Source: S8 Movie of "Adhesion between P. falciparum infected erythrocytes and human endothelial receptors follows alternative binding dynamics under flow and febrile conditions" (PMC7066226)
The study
The authors pump human red blood cells infected with Plasmodium falciparum over cell layers carrying different receptors, at set shear stresses and temperatures, and track each infected cell with software.

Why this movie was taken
S7 and S8 belong to the HBEC-5i part. HBEC-5i is a human endothelial line with the receptor CSA on its surface; the infected cells (IT4 isolate) had been selected on it at least seven times. Assays used cells with or without knobs (surface protrusions), at 22, 37 or 40 °C; which condition this file shows is not stated. Flow for this part was 0.9 dyn/cm², filmed for 30 min, one image every 5 s. The grey image is transmitted light, with the cell layer as background. Coloured marks with numbers are added by the tracking software and label individual tracked objects; they are not fluorescence or times. No clock or scale bar; playback order is not confirmed. The identification rests on file order.

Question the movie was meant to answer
Do infected red cells attach to this layer under flow, and how do they behave once in contact with it?

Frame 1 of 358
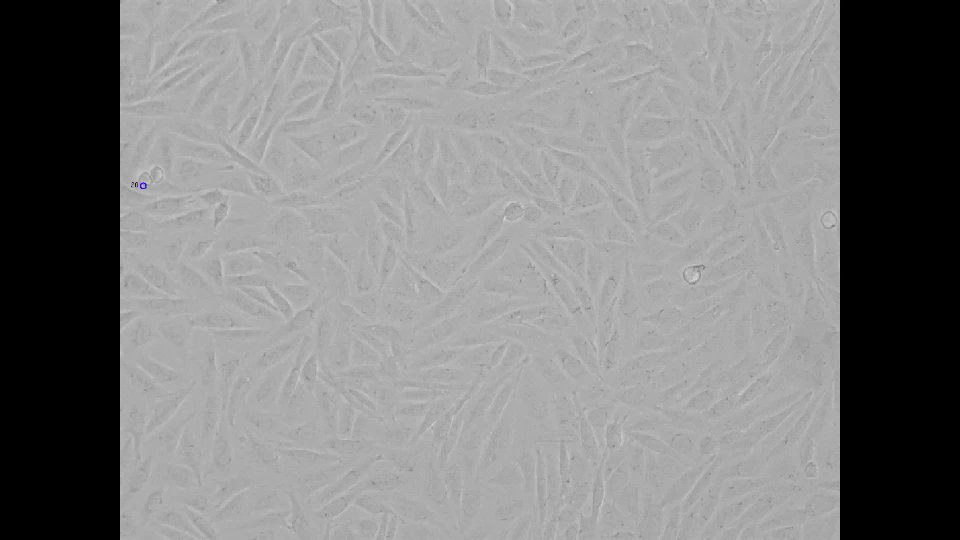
The layer cells form a nearly continuous carpet, the stand-in for a vessel wall on which parasitised red cells can settle. They are thin and spindle-shaped, lying in locally aligned patches with no single direction across the field, so the flow does not seem to have oriented them. They look unlike the broad, flat cells in the study's two movies captioned IT4 and CSA, so this is probably not the HBEC-5i layer. A few rounded, refractile cells sit on it, about twice as wide as a red cell; they are probably dividing or loosening layer cells.

The other partner is the infected red cell. From other work, *P. falciparum* exports PfEMP1 adhesins to the red cell surface, usually clustered on knobs, and different variants bind different receptors. In the body, this adhesion holds mature parasites in the microvasculature or placenta, out of reach of splenic clearance. Under flow, drag works against the bonds: if they form and break quickly, a cell rolls; if enough hold, it stops.

The experiment asks which happens here. The layer is almost bare. The software marks one object, but that mark lies on the rim of a rounded cell with no separate body inside it. A small, drawn-out body at the edge of another, isolated rounded cell is the likeliest red cell in contact; one image cannot show whether it is bound or moving.

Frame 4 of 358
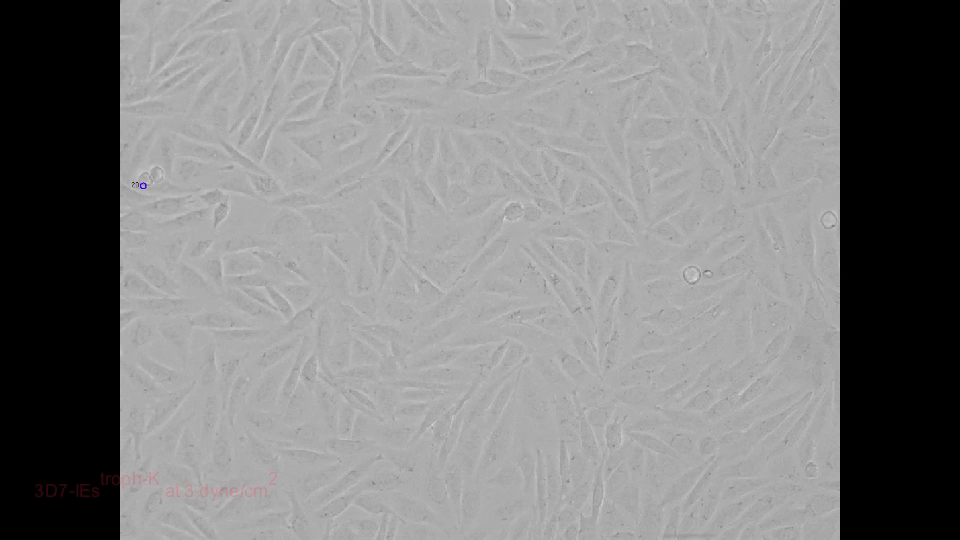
A small body, about the size of a red cell, comes off the rim of the isolated rounded layer cell and now lies just beside it. It is probably a red cell briefly caught there and then released, though a shed fragment of the rounded cell is also possible. The one mark stays on the rim of its rounded neighbours, but no separate body can be made out under it, so it may be the rim itself. Faint streaks parallel to one another appear over different parts of the layer, probably unbound cells blurred as the flow carries them past.

A caption fading in reads 3D7-IEs, "troph-K", at 3 dyne/cm², so the IT4, HBEC-5i, 0.9 dyn/cm² identification is almost certainly wrong, and CSA with VAR2CSA need not apply. "Troph" indicates trophozoites, the stage that displays PfEMP1. "-K" means knobless: the study's other captions use "+K" as well. The layer and its receptor are not named. In transgenic CHO cells, binding to CD36 is reported at shear below 4 dyn/cm² and binding to ICAM-1, CD9, P-selectin and CSA mostly from 2 dyn/cm² down (PMC9785914), so 3 dyn/cm² points to CD36, as an inference only. The higher shear would load each bond more heavily.

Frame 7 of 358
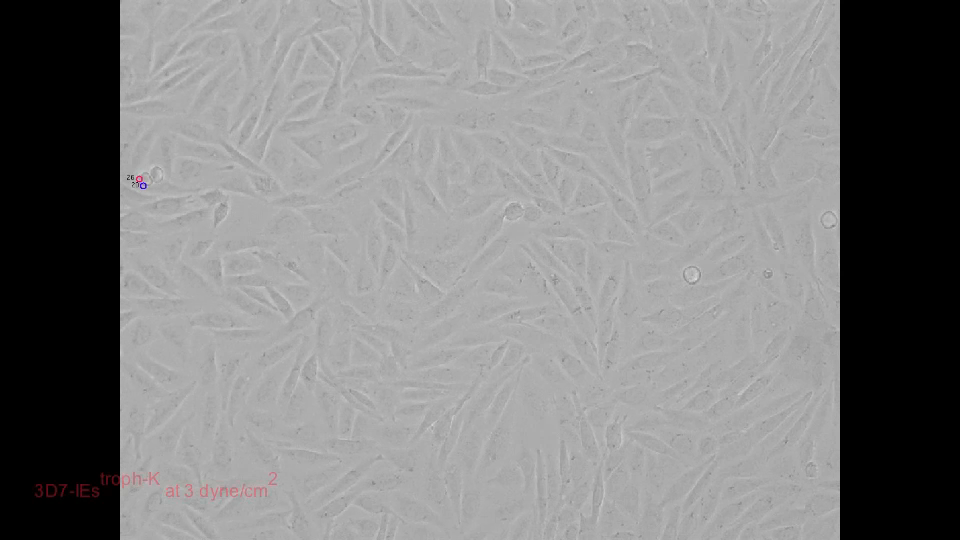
The small body beside the rounded layer cell lets go: in a single step between recorded images it appears six to seven of its own diameters farther away, parallel to the earlier streaks. Such a move suggests that only a few short-lived bonds, or simple shelter, had kept it beside the rounded cell, which strengthens the red-cell reading over a shed fragment, though one cell could have left as another arrived. Each recorded image is shown three times, so the apparent stillness before the move is not evidence of a pause. If it is the same cell, it has not gone with the free stream. At 3 dyn/cm² an unbound cell near the wall should cross the field within seconds, so this one was probably slowed or recaptured by new bonds, as in rolling.

The first mark has not moved. The software now adds a second mark touching it, also on the rim of the rounded cells. Neither encloses a body distinct from that rim, so false detection is likelier than newly caught infected cells. The layer itself does not change.

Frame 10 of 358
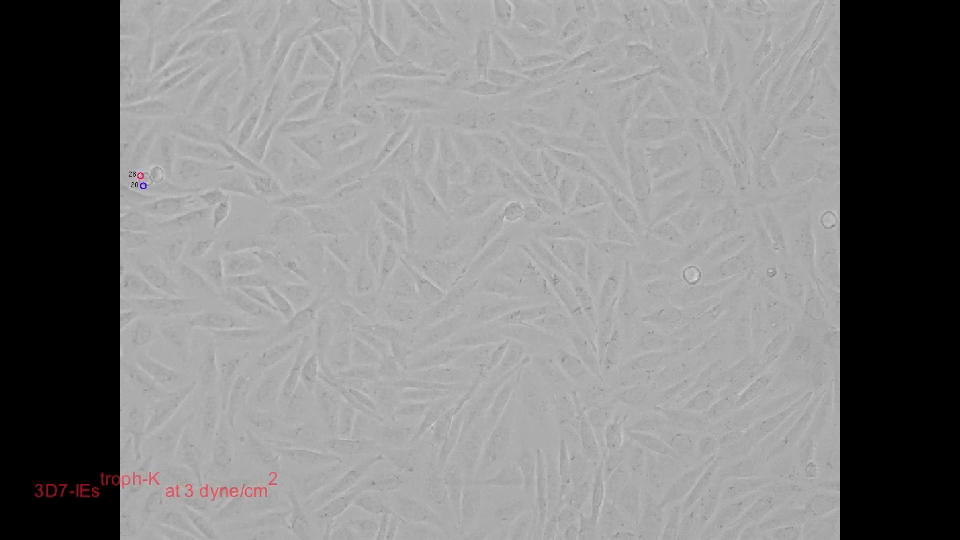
The small body near the isolated rounded cell now creeps rather than jumps: it advances about a third of its own diameter, still away from that cell. At 3 dyn/cm², an unbound red cell near the wall should move at hundreds of micrometres per second. If this is a red cell imaged every 5 s, it averages under 1 µm/s, so something is holding it to the layer. Rolling, with rear bonds breaking as front ones form, would fit; a tether stretching or a loose fragment dragging is still possible.

At the other rounded cells, the first mark stays fixed. The second shifts along the rim by less than a diameter, following the outline of the layer cell, which again favours false detection over a caught red cell. The layer does not visibly change.

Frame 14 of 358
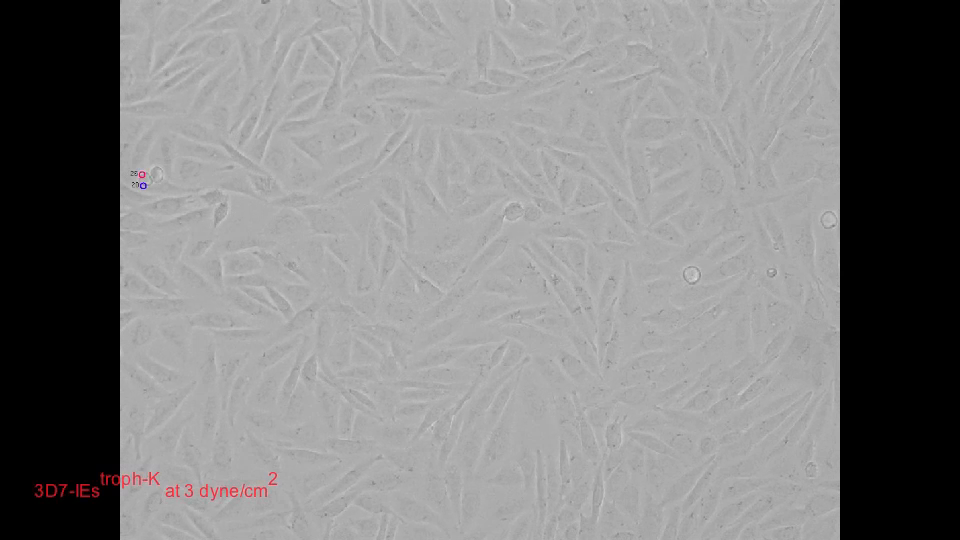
The small body lying off the isolated rounded cell has nearly stopped. It stays within a fraction of its own diameter of its last position, having jumped and then crept before. If it is an infected red cell, more adhesin-receptor bonds have probably formed than drag is breaking, so slow rolling is giving way to a pause or to arrest. A cell caught on a ridge of the layer would look the same. The evidence is thin, since this covers a single new recorded image.

The fixed mark by the clustered rounded cells stays put and its neighbour shifts slightly along the rim. With no body visible under either, they say little about attachment.

A dark body is visible at the edge of the field, well away from both, and may be another cell arriving. The layer is unchanged and still nearly bare, so captures remain rare.

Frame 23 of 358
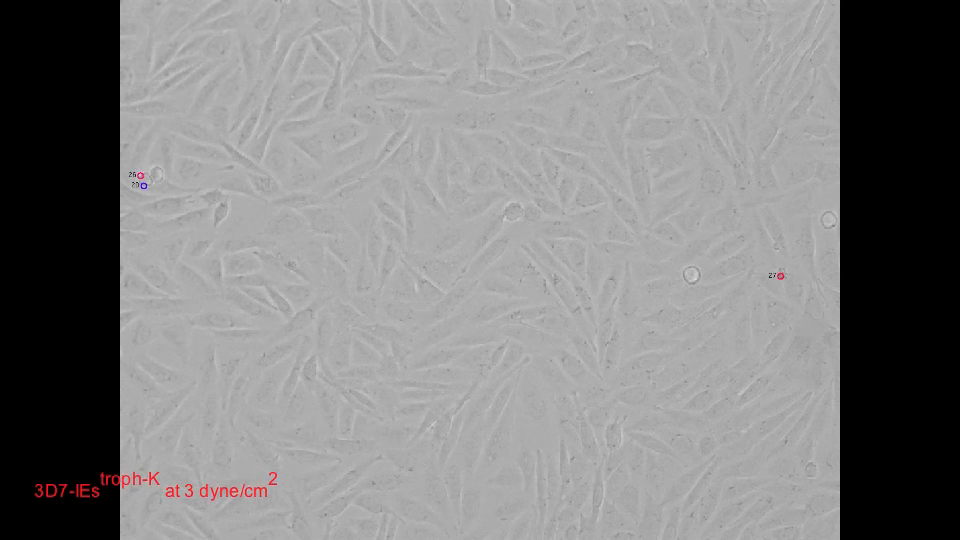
The small body off the isolated rounded cell starts moving again and probably tumbles as it goes. It first turns from a round outline to a narrow, dark one with little displacement, then sits about one diameter farther along the same path, where it nearly stops. The narrow outline fits a flattened cell seen edge-on, so this is probably a red cell flipping end over end: bonds at its rear edge give way, drag pivots it over the front edge, and a fresh patch of membrane binds. In other work, disc-shaped trophozoite-infected cells flip this way, while rounder schizonts mostly roll smoothly (PMC6269544). With one edge-on view, sliding with a brief tilt remains possible.

The slowdown seen before was therefore a pause, not arrest. The software now tracks this cell, though its marks on the rounded cells' rim show that a mark alone does not prove an infected cell.

The dark body at the field's edge shifts by only a fraction of its diameter before it leaves view, so it too was probably slowed by the layer. The marks by the clustered rounded cells shift no more than tracking jitter.

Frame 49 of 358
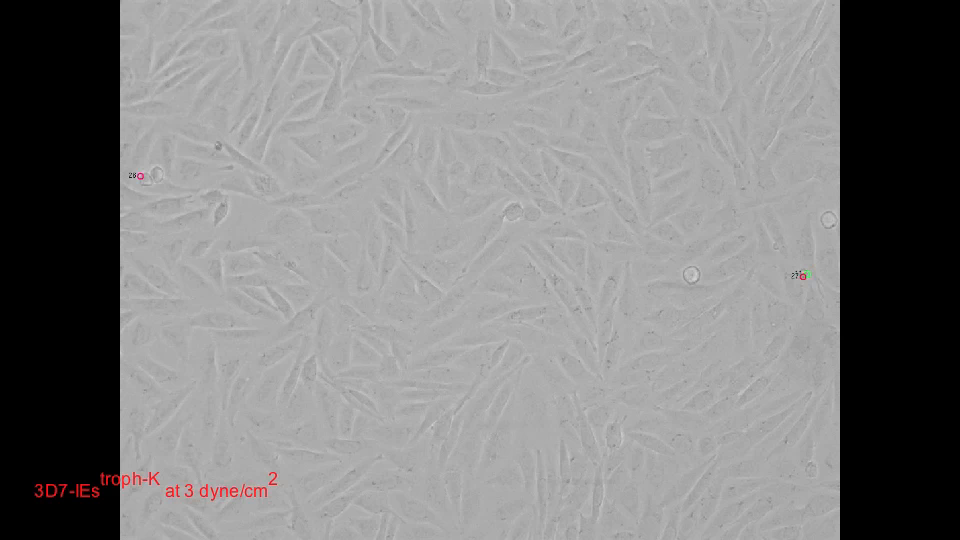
The small body off the isolated rounded cell keeps rolling or flipping slowly: it travels about two to three of its own diameters along the same path, in uneven steps with near-stops between them, and never slips back or escapes into the stream. If it is an infected red cell, enough adhesin-receptor bonds probably form at its leading edge to replace those drag breaks at the rear, but too few accumulate to arrest it. The pauses probably mark moments when several bonds share the load, although ridges in the layer could also slow it. A second mark appears against this body late on; one cell detected twice is likelier than a new arrival.

By the clustered rounded cells, one mark stays fixed while its neighbour slides along the lower rim and disappears, leaving nothing behind, so it was false detection.

A dark, compact body enters beside that cluster and, if one cell, moves about seven diameters in the next recorded image, reaching a spindle-shaped layer cell. That is too far for the slow rolling seen elsewhere but slower than free flow, so it is probably skimming the layer with few or brief bonds.

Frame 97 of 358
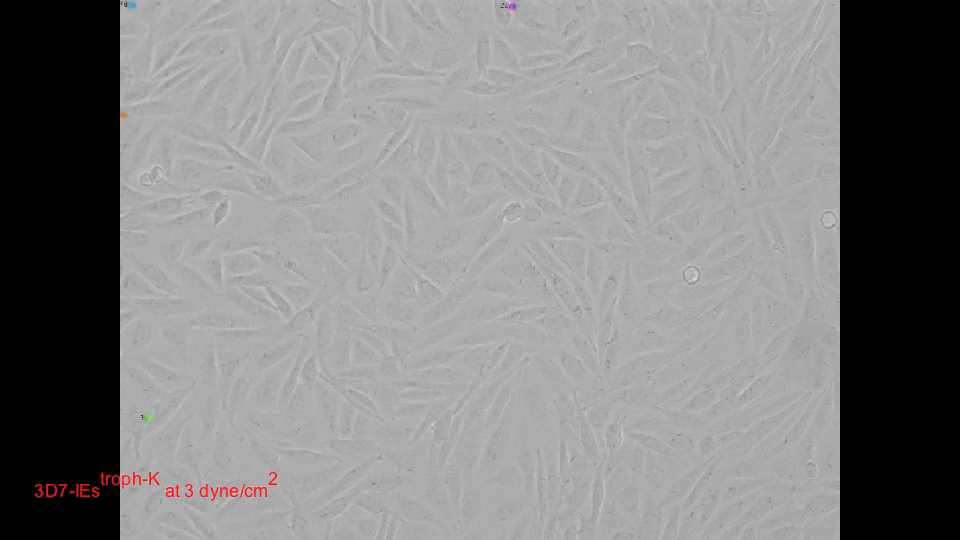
Infected cells, if that reading is right, are now crossing the layer by continuous rolling instead of stopping. The slow one moves almost four more of its own diameters in uneven steps and passes out of view downstream. Its bonds therefore held it against drag without arresting it in this field.

A second tracked body, also consistent with a rolling infected cell, enters and covers about fifteen diameters in the same direction, more evenly. It is still far too slow for free flow if images are 5 s apart. The difference probably reflects how many adhesin-receptor bonds each forms at once, through surface adhesin load, parasite age or cell shape, or local receptor density. Late on, tracked objects appear at the upstream edge, two of them creeping and one advancing faster, which suggests cells captured before entering this view.

The mark beside the clustered rounded cells vanishes and nothing separate is left there, so it was probably a misdetected layer cell. The dark body that had reached the spindle-shaped cell is carried about twenty diameters in its next step and is then gone, so any contact was brief.

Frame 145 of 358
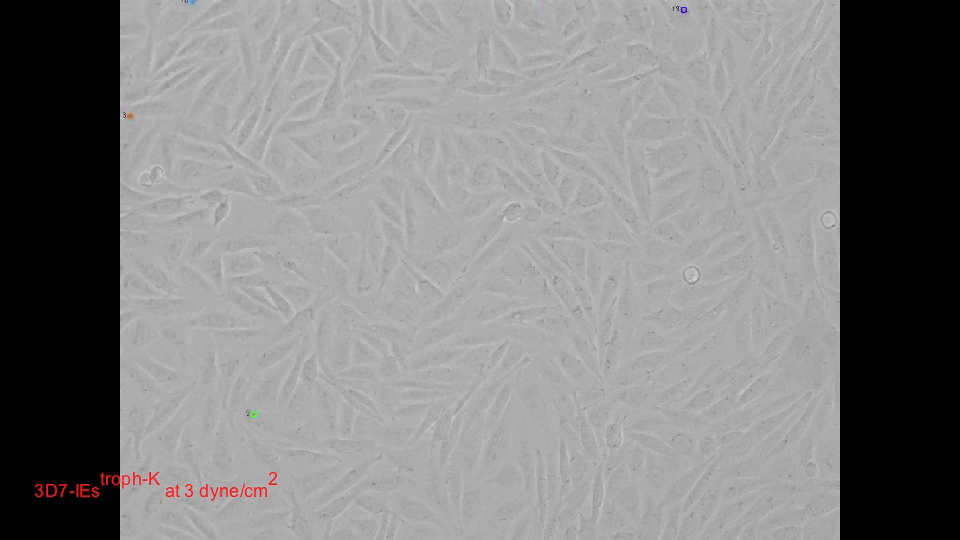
The infected cells, if that reading holds, now roll or flip across the layer at very different speeds under the same flow. All four tracked objects move downstream, which supports the earlier idea that they were captured before entering view. The fastest covers nearly twenty of its own diameters fairly evenly, if it is one cell whose mark was relabelled midway. A second goes about half as far in bursts, nearly stalling once before moving on. A third creeps, then speeds up, while the fourth shifts a diameter at most.

Because drag is roughly equal over one field, this spread probably comes from the bonds: cells differ in how many adhesins they present, and patches of the layer in receptor density. The bursts and stalls within a single track favour local variation, or flipping of a disc-shaped cell, over a fixed property of that cell alone. The marks hide cell shape, so rolling and flipping cannot be separated here. No tracked cell visibly lets go into the stream, and the layer is unchanged.

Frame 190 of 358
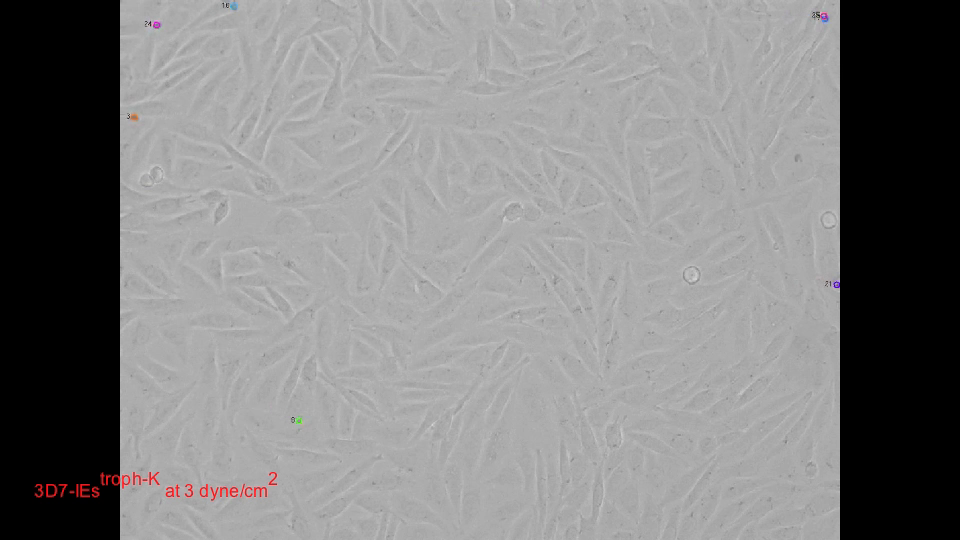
Rolling or flipping is still the rule among the putative infected cells: none tracked across this interval arrests or visibly escapes. The fastest covers roughly another sixteen of its own diameters without stalling. Two others manage about five each, and one of these alternates advances with standstills, again suggesting that clusters of bonds briefly hold before drag breaks them. The slowest moves about half a diameter, so its bonds are nearly balancing drag.

Two newly tracked objects appear inside the field. The one near the upstream side was probably already visible, unmarked, at the upstream edge a few images earlier, so it is late detection of a cell that rolled in. The other seems to appear first as an unmarked body just behind the isolated rounded cell, then some ten diameters on, where it is marked; it was perhaps slowed or caught in that cell's wake. It rolls to the edge, pausing once.

An untracked dark body, if one cell, creeps in upstream, crosses most of the field much faster, nearly stops, then moves on, changing from a flattened to an oval outline. This probably reflects brief tethering and tumbling, though separate passing cells or a clump could look similar.

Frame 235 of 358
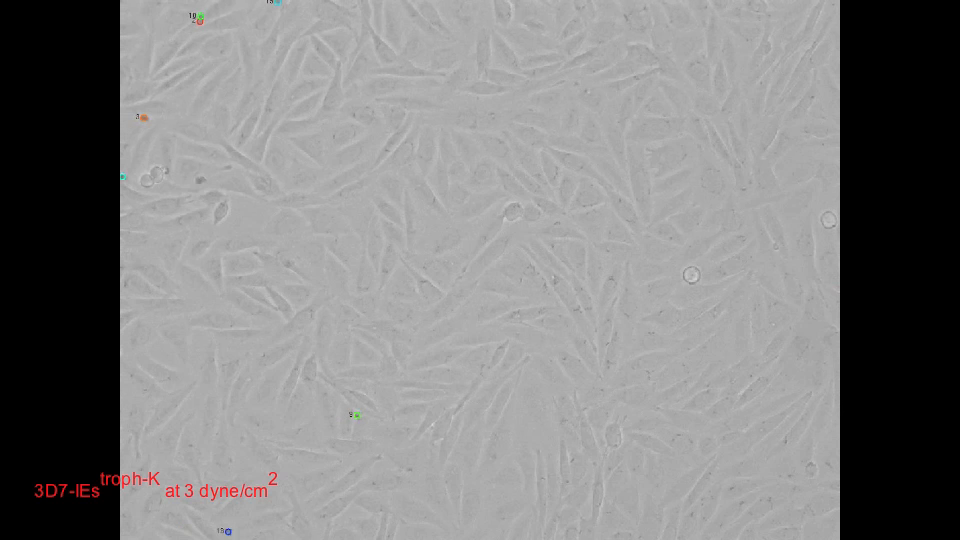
Putative infected cells keep entering from upstream and roll or flip across the layer, so rolling contact remains the usual outcome. Two leave at the downstream edge. One mid-field cell shows the cycle best: it creeps, accelerates through most of its six to seven diameters, then nearly stalls. Its neighbours roll on under the same flow, so it probably reached a patch where bonds formed faster than drag broke them. Another cell, if one cell relabelled midway, advances about five diameters and then halts; the second mark now beside it is either a double detection or a new neighbour. The slowest cell moves little more than a diameter.

Two untracked dark bodies differ sharply: one crosses about sixteen diameters between sampled views and disappears, while the next, first seen just downstream of the clustered rounded cells, covers only three to four. The slow one is probably held by bonds, or sheltered in the cluster's wake; its irregular outline could mean a tilted cell or a clump. A further small body now touches the cluster, perhaps a fresh contact.

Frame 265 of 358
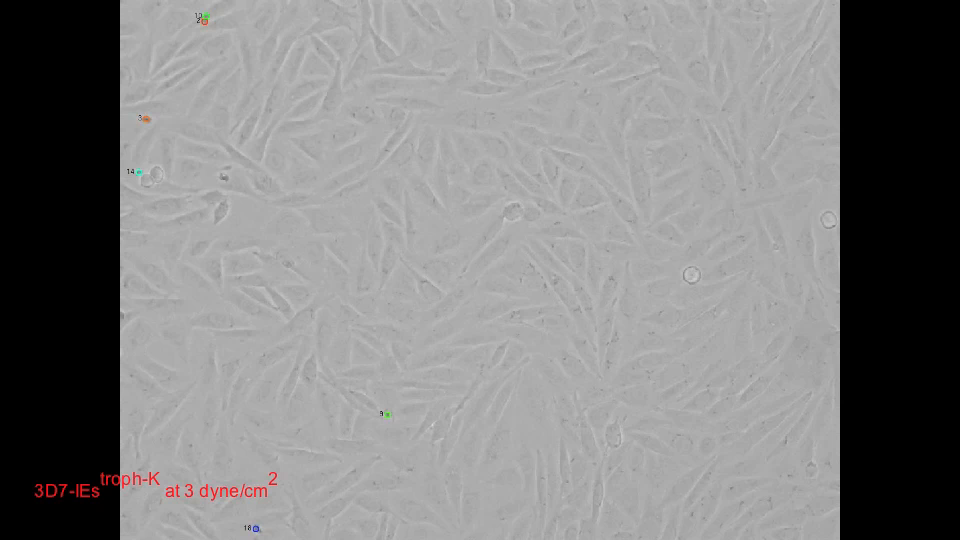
Rolling or flipping continues, and now the cells' bursts fall out of step, which argues that bonds rather than changing flow set the pace. The mid-field cell leaves its stall, rolls quickly, then creeps again, three to four diameters in all. A cell farther to the side advances early, then nearly stops. Meanwhile, the dark body downstream of the clustered rounded cells does the reverse: almost held at first, it then moves about two to three diameters. Its irregular outline changes as it goes, fitting a tumbling cell or small clump releasing one set of bonds and forming another.

The small body touching the cluster did not stay: it leaves, overtakes that slow dark body and is gone by the next view, so its contact was probably weak or mechanical. A tracked cell entering upstream creeps at a steady pace to the cluster's rim and begins to edge along it, perhaps steered by the obstacle.

The paired marks creep forward together by about half a diameter, so they are held firmly but not fully halted. The slowest cell scarcely moves.

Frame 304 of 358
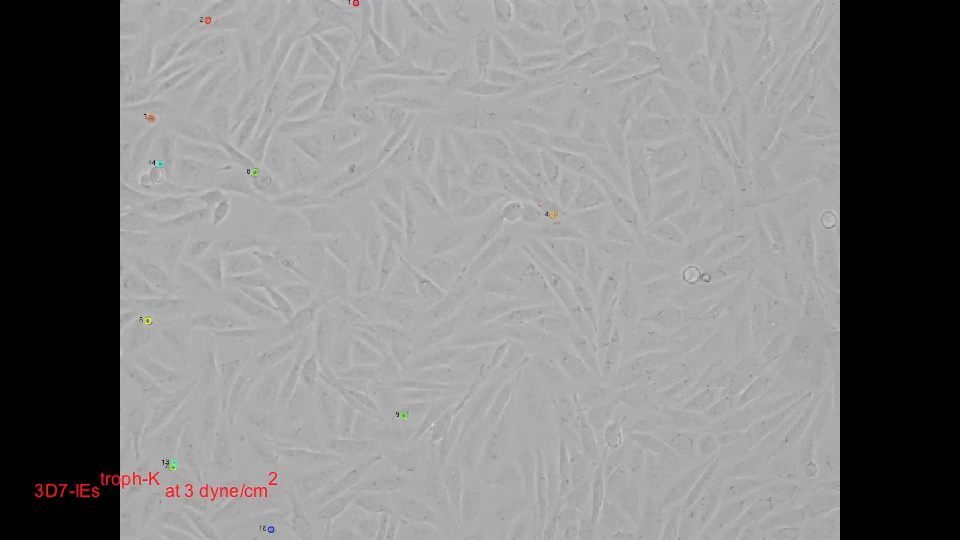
The rounded layer cells now look like recurring sites of contact, which probably let go of putative infected cells rather than hold them. One small body appears just behind the isolated rounded cell and rolls on downstream to the edge of view; a second touches the same cell at the end of the interval. Another appears on the downstream face of the clustered rounded cells, edges away, jumps about twelve diameters in one recorded image and is then slowed again in mid-field, so it was not lost to the stream. A tracked cell appears just behind a third rounded cell and creeps about three diameters. Slower flow in their lee may give bonds time to form, though passage over the top could look the same. The cell steered to the cluster earlier slides around its rim at barely changed speed and is still in contact, so the obstacle, bonds or both may be holding it.

Elsewhere slow rolling or flipping continues. One cell enters upstream, changes outline as it speeds up, then nearly stalls, like a tumbling cell catching new bonds. That body and the slow dark one beyond the cluster become tracked, so untracked bodies probably include the same kind of cell. The upper paired marks lose one member with little movement, favouring double detection.

